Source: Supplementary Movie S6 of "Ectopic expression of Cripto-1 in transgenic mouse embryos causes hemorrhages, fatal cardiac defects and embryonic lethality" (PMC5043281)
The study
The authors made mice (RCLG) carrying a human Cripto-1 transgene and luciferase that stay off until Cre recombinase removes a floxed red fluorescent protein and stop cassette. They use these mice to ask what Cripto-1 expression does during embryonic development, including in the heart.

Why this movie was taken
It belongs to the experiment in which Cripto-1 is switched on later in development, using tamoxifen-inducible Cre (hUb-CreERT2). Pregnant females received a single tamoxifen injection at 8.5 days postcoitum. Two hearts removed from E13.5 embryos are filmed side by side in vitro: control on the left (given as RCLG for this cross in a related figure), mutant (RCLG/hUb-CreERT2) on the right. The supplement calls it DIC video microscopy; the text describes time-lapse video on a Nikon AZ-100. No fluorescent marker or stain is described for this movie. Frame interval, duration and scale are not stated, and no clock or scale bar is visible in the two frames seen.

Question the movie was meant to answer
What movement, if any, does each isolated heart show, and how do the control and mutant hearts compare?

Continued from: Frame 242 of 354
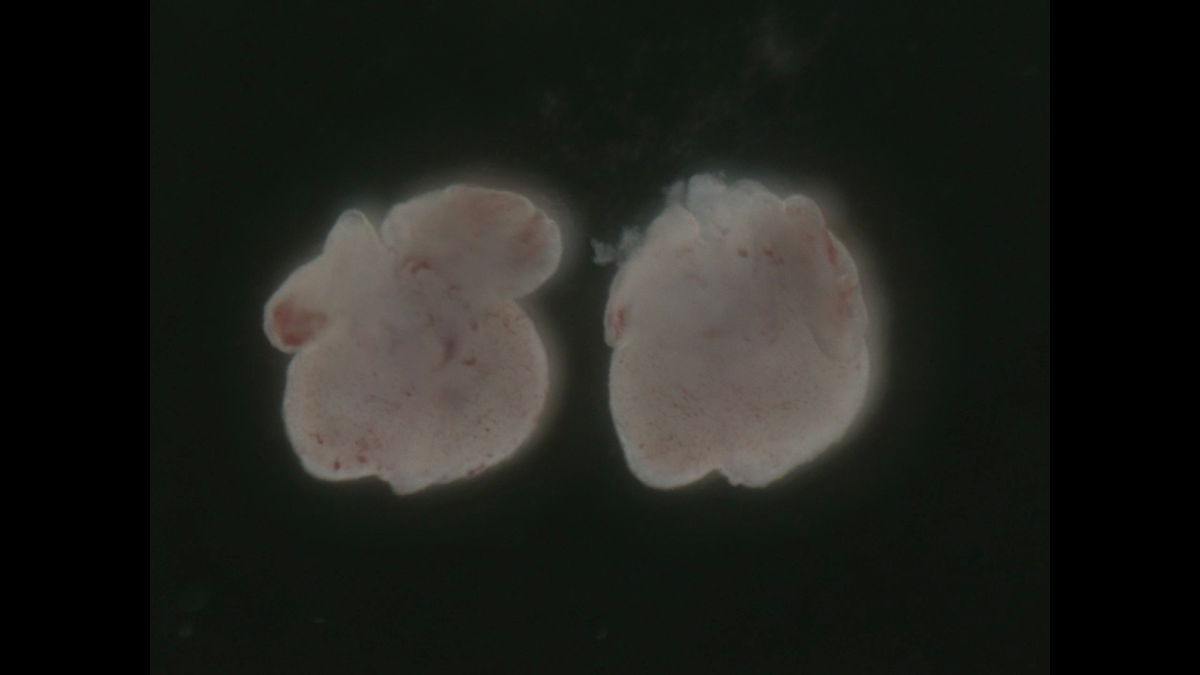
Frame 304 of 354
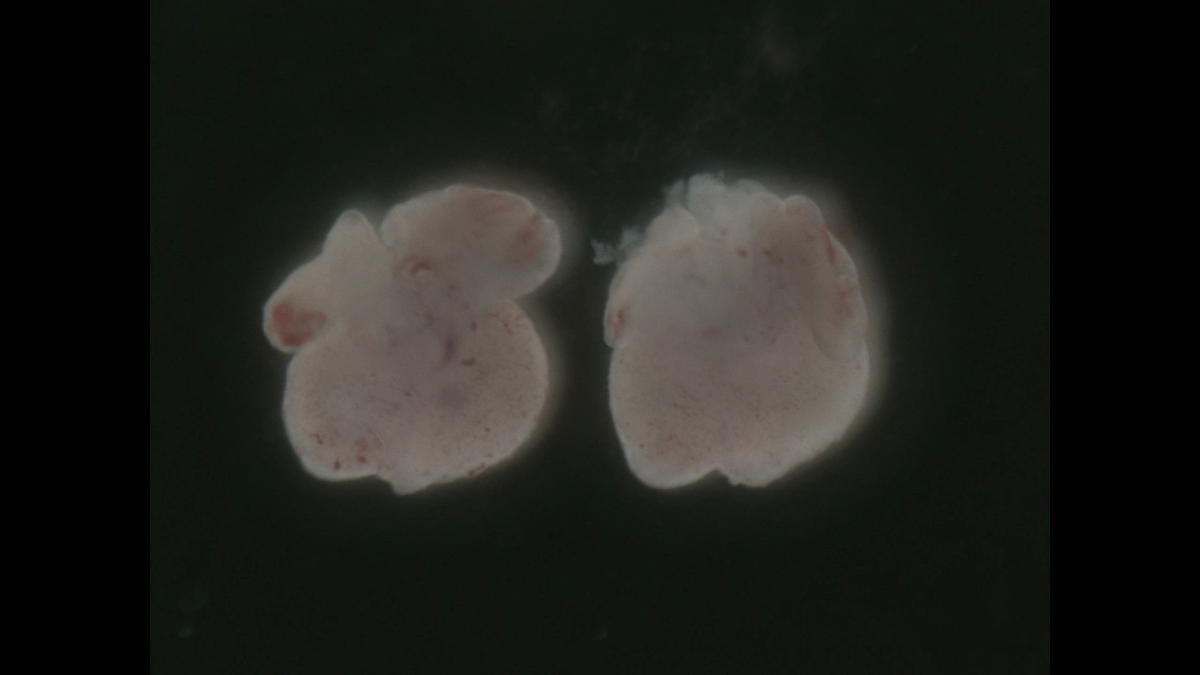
Both hearts still contract spontaneously, each slightly more slowly than before. The control ventricles make nine strokes. From frame 247 to 291 they follow each atrial lift at intervals of five to seven frames. They then pause for about twelve frames, the longest gap so far; the appendages lift once near 294 without a ventricular stroke, then again at 301, and that impulse is conducted. The stroke begins at 302, reaches full excursion at 303 and is returning by 304. The stroke after the pause is as fast as the others, so contraction is intact and the fault probably lies in impulse formation or conduction.

The mutant contracts five times, near 243, 259, 273, 287 and 302, now about 15 frames apart rather than 13, so its pacemaker may be slowing too. The last beat overlaps the control's stroke but starts at 301, during the control's atrial lift, so the stroke did not trigger it. Base, ventricular wall and apical lobe still move together, with no separate atrial lift between beats. The ventricular movement is as large as the control's; the base moves less than the control's appendages, which does not by itself show weaker contraction.

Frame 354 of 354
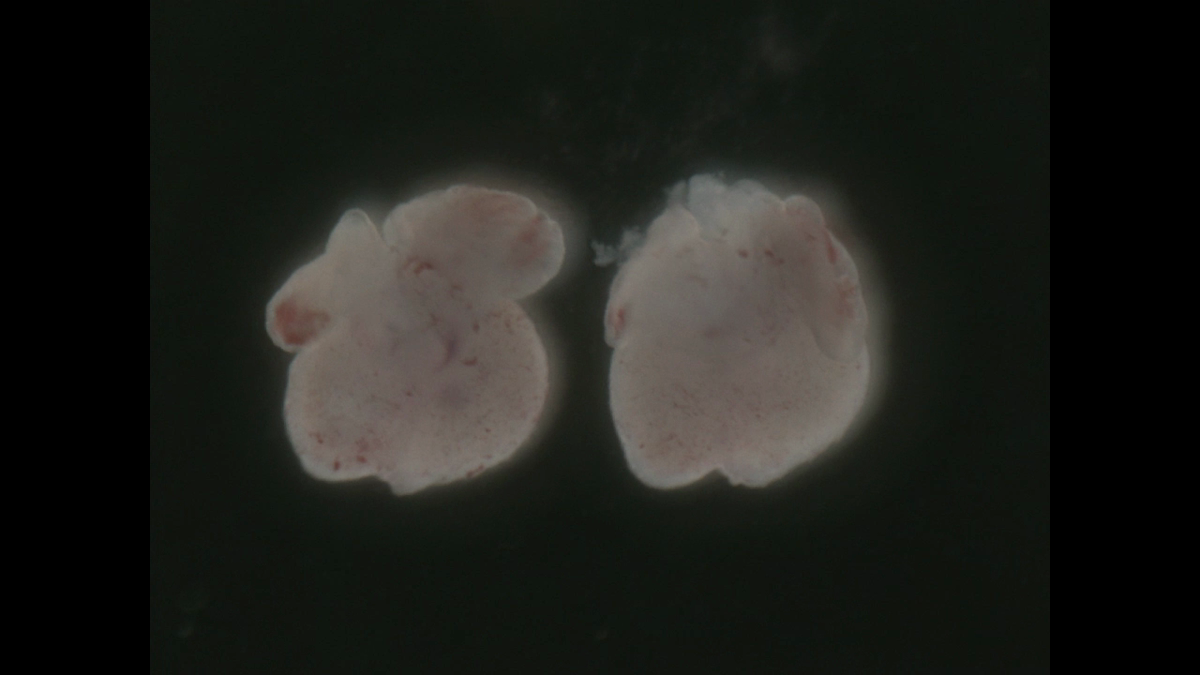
The control heart finishes the movie still contracting well, but with dropped ventricular beats. Only six strokes occur in these fifty frames, with pauses of about ten frames after 317 and 333. The appendages lift without a ventricular response at 312, and again at 318, immediately behind a stroke. These early lifts suggest premature or echoed atrial impulses that cannot be conducted. The last complete cycle is normal: the appendages lift at 348, the ventricles begin to contract at 349 and reach full excursion at 350, and both ease back to rest by 354. Chamber form, retained blood and stroke size persist, so I see no contractile failure or emptying; the change is in rhythm.

The mutant contracts three times, at 318 to 319, 337 and 350, at intervals of up to 18 frames, so its rhythm is slow and irregular as well. The beat at 337 falls while the control rests, which again shows that it contracts on its own, while the one at 350 merely coincides with the control's stroke and has returned by 352. Both hearts beat, the mutant about half as often as the control ventricles over the whole movie. Its ventricular movement is not visibly smaller. One heart of each genotype cannot show that Cripto-1 causes the slower rate.

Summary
Embryonic heart muscle generates its own rhythm, and both hearts here do so. In the control, each complete cycle has two steps. The atrial appendages lift while the ventricles are still, and about two frames later the ventricles contract abruptly, swinging the appendages with them, then relax more slowly. That order fits excitation passing from atria to ventricles with a delay at the atrioventricular canal.

The control's ventricles make 54 strokes, but not evenly. Until about frame 130 they come in groups separated by pauses of about ten frames, and in each pause the appendages lift once, on schedule, without a stroke (frames 10, 31, 56, 77, 98 and 131). From 138 to 219 every lift conducts, as the atrial interval lengthens from about 5.3 to 5.8 frames. Later lifts that arrive early fail to conduct, and pauses return.

The mutant contracts 27 times, typically 13 frames apart (9 to 18), with longer intervals late on. Its base, ventricular wall and apical lobe move together, and it is still between beats. Neither heart visibly swells, collapses or empties.

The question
The movie answers it for these two hearts. Both beat, and the mutant beats half as often as the control's ventricles. The ventricular wall and apex move about equally far in the two. Only the mutant's base moves less than the control's appendages, and orientation could account for that. The mutant's movement is its own: it stays still through many control strokes and contracts during control pauses (for example frames 34, 132 and 337). Rates per minute and force cannot be given, because no time scale or load is known. A few frames are probably missing between 44 and 53. With one heart per genotype, the slower rate cannot be attributed to Cripto-1. In the companion E14.5 pair from this cross, only the control beats.

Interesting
First, the control shows what looks like second-degree atrioventricular block. Within the clear early groups the stroke interval shortens slightly, and the pause is a little shorter than two strokes, as in Wenckebach group beating (the term is reviewed in PMC11604727). Cooling, dissection injury or an unfavourable medium could weaken the junction. I am confident that atrial lifts continue without strokes, less so of the exact type of block. Optical mapping at controlled temperature would decide.

Second, the mutant shows no atrial lift before its beats or between them, although the same analysis finds it easily in the control. Its rhythm may arise below the atria, or atrial contraction may be hidden by orientation or too weak to see. Voltage or calcium imaging of the mutant's atria would separate these.

Third, the mutant's atria lie close against its ventricles and look less distinct from frame 1. Altered chamber growth is possible, but orientation or collapse could look the same, so confidence is low. Serial sections or three-dimensional imaging of several littermate hearts, with atrial and ventricular markers, would decide.

